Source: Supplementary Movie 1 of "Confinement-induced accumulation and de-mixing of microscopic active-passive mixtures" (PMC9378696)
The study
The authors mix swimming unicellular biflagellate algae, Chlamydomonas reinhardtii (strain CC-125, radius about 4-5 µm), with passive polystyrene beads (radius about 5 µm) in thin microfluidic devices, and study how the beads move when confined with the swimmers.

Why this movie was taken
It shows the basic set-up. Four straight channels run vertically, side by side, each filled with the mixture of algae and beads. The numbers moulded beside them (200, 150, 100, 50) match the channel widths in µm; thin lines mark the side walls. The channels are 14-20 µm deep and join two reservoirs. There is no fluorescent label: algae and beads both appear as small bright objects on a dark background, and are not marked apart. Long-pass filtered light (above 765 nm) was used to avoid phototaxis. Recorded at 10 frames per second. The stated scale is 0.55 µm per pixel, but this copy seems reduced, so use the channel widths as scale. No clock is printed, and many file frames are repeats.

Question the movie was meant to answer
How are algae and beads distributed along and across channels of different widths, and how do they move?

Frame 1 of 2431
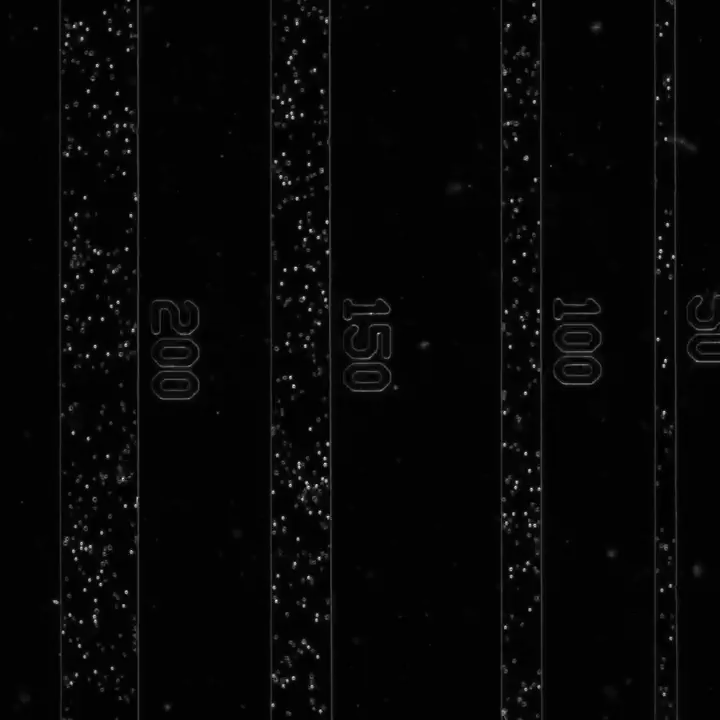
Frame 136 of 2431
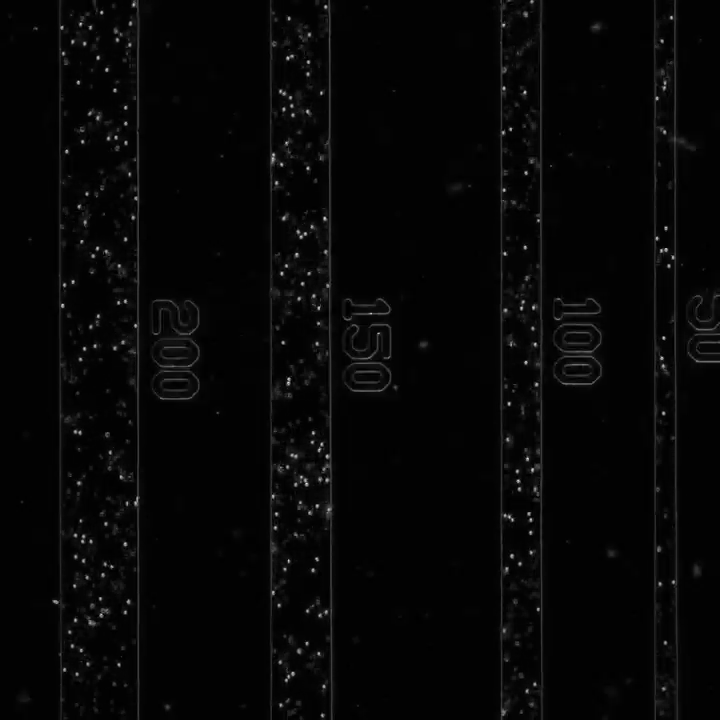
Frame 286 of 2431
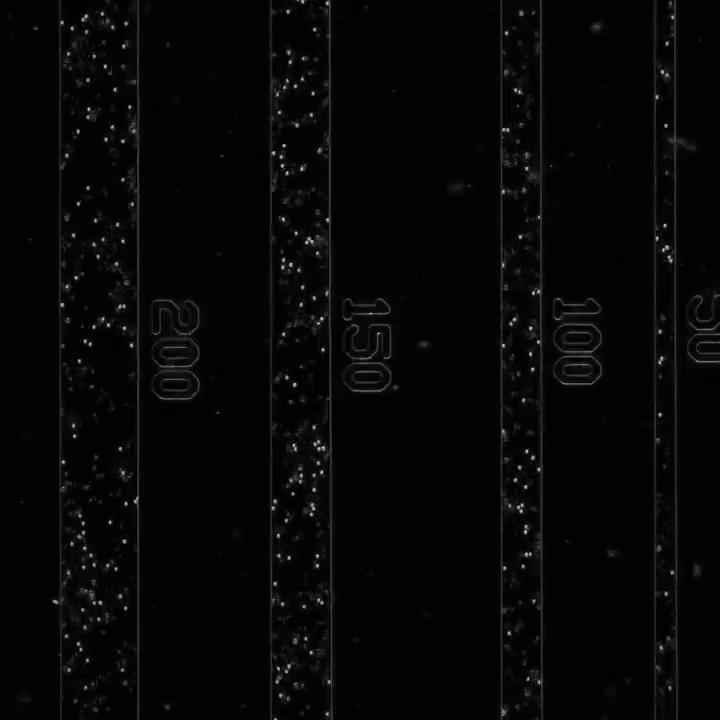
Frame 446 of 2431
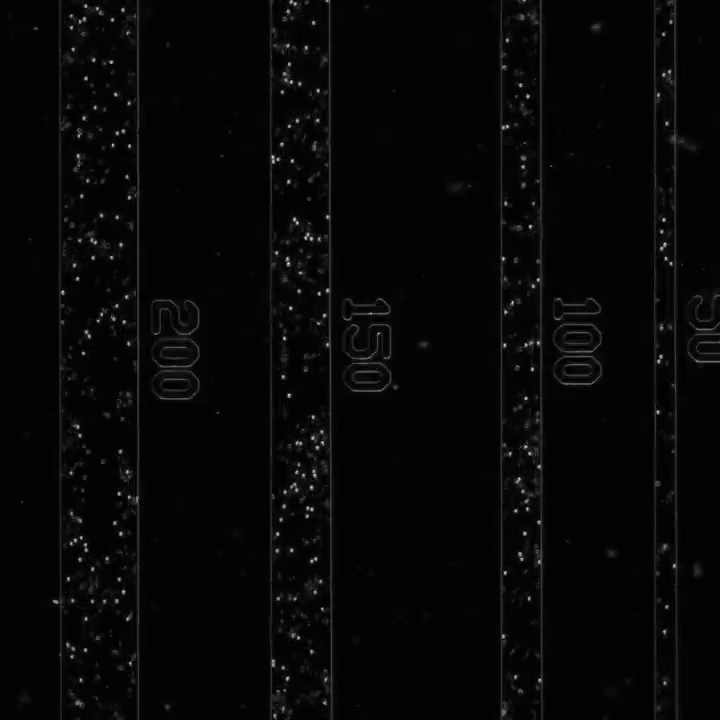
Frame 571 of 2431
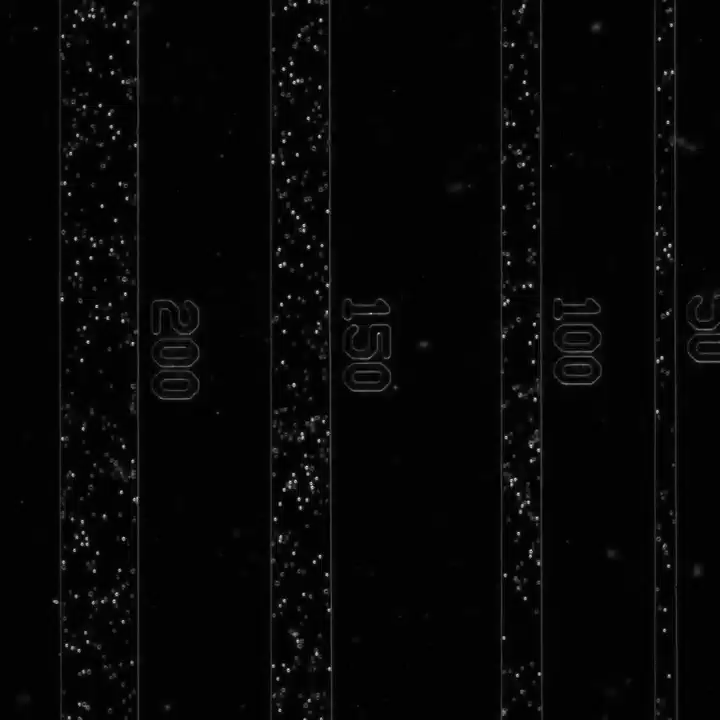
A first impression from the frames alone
A bead-free stretch stays open longer than independent bead steps suggest, although swimmers cross it freely. A stretch about 200 µm long holds rings but no compact beads throughout, and has not clearly narrowed by the end. The notes give ordinary bead steps of about 2 µm per five file frames, with about 3% above a bead diameter. About 486 independent steps of that size would spread a bead by roughly 50 µm or more, so both edges should have frayed noticeably. Three explanations remain: much of the jitter is reversible or measurement noise, successive pushes cancel, or swimmer activity in the gap keeps beads out. The last would be a local, self-maintained separation of swimmers and beads without any activity gradient imposed from outside.

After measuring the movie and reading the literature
Bead-free gap survives within chance limits
One stretch about 0.2 mm long stays free of beads all through the movie while algae swim in it, but random swimmer-driven wandering alone leaves such a gap open in roughly one simulated run in ten, so this single gap does not show that anything keeps beads out.

The decisive controls, the same gap without swimmers and repeated gaps, are not in these data, so this report concerns one gap.

The gap is real. In the widest channel about 195 µm holds algae but no beads at the start, and about 200 µm is still bead-free at the end. It is not fixed to the chip; it travels with a slow shared creep.

The reader was right that beads wander freely. Displacements add up nearly as a random walk, with uncorrelated steps and no visible noise floor, so pushes do not generally cancel, and an average bead should wander about 50 µm.

It does not follow that the gap must close. Few beads border it and they wander both ways. Simulations from the real starting positions end with gaps of 85-207 µm; 6-7% reach the observed one, and 10-18% reach the observed average over the movie. This is the slow end of chance, for a gap noticed because it lasted. Among 20 gaps in four channels, 3 have p at or below 0.1, but p averages 0.46; in 56 shorter tests, 5 are below 0.1 and the average is 0.58. There is no general excess of survival.

Some measurements lean the other way. Two of three gaps in this channel are at p 0.05-0.07, edge beads drift slightly outward (14 and 11 tracks, under two standard errors together), and a soft outward bias of 0.06-0.12 µm per frame fits the average gap better than free wandering. Swimmer-like spots are 5-10% commoner in the gap, on a crude count. A hard barrier at the starting edges is ruled out, in 0 of 3000 runs, because the gap dipped to 151 µm; barriers of 138 µm or less are not ruled out.

The best reading is an uneven patch that known jump-driven diffusion had not erased. What made the patch is untested: random placement is unlikely to (expected 0.02), and uneven loading is inference. The source paper supplies the mechanism and a compatible diffusivity if frames are about 1 s apart, but neither text nor Figures 1-4 show density along the channels; Supplementary Fig. 3, a swimmer-free stretch, is evenly filled. The nearest known result, PMC4992151, already shows a bead band relaxing at the rate expected from tracked beads. The authors' full recordings (80,000 images per width) could test the soft bias.

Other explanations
1. Jitter is noise or reversible: under 1%; MSD is near-linear from lag 1 with no negative step correlation.
2. Successive pushes cancel: about 4%; contradicted for the population, though MSD/lag at lag 100 for edge regions falls to 2.2-3.4 against about 5, on few tracks.
3. Neighbouring beads move together: about 2%; step correlation 0.20 below 15 µm, 0.03 at 15-30 µm and near zero beyond in this channel.
4. Hard barrier at the gap's starting edges (195 µm): rejected; 0 of 2000 and 0 of 3000 runs dip to the observed 151 µm. A 159 µm barrier also fails on that dip, by construction. Narrower barriers of 138 or 115 µm are NOT rejected: 21% and 13% reach the observed mean and 59% and 78% the observed minimum. About 4%.
5. Soft outward bias, for example from slightly more swimmers in the gap: NOT rejected. A bias of 0.06-0.12 µm per frame fits the mean gap better (41-75% of runs reach it) than free diffusion (11%), and the edge tracks have that sign and size. Against: not significant, one selected gap, no general excess in 20 gaps, and the swimmer excess is 5-10% on a proxy biased by beads hiding swimmers. About 13%.
6. Fixed chip feature: about 2%; the gap moves with the beads.

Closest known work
PMC4992151 (opened by passages), nearest: a band of 1 µm beads in a uniform suspension of the same alga spreads diffusively, with the diffusivity given by tracked single beads. Same: an uneven bead distribution relaxing by swimmer-driven jumps. Differs: bead size, a filled band instead of a gap, no edge statistics. PMC9378696 (source, opened): same beads and model, profiles across the channel only. PMC10723115 (search result only, a check, not opened): Poisson tracer statistics in dilute active suspensions. Two searches for depletion without an imposed gradient gave no close match in titles and openings. Left as new: only the description of one slow-filling gap, with no established mechanism beyond known diffusion.

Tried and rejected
First refilling simulation missed about 19 starting beads, gave an over-lenient null (median 178 µm), and its 245 µm end gap was a tracking loss; replaced by a check. Density-wave relaxation was too noisy to use; many modes decayed faster than predicted and a few slower. Static-speck noise estimate was contaminated and dropped. My earlier draft rejected any sharp barrier; testing narrower ones showed that was too wide, so it now covers only barriers near the starting edges. Movies 2-5 gave no matching geometry.

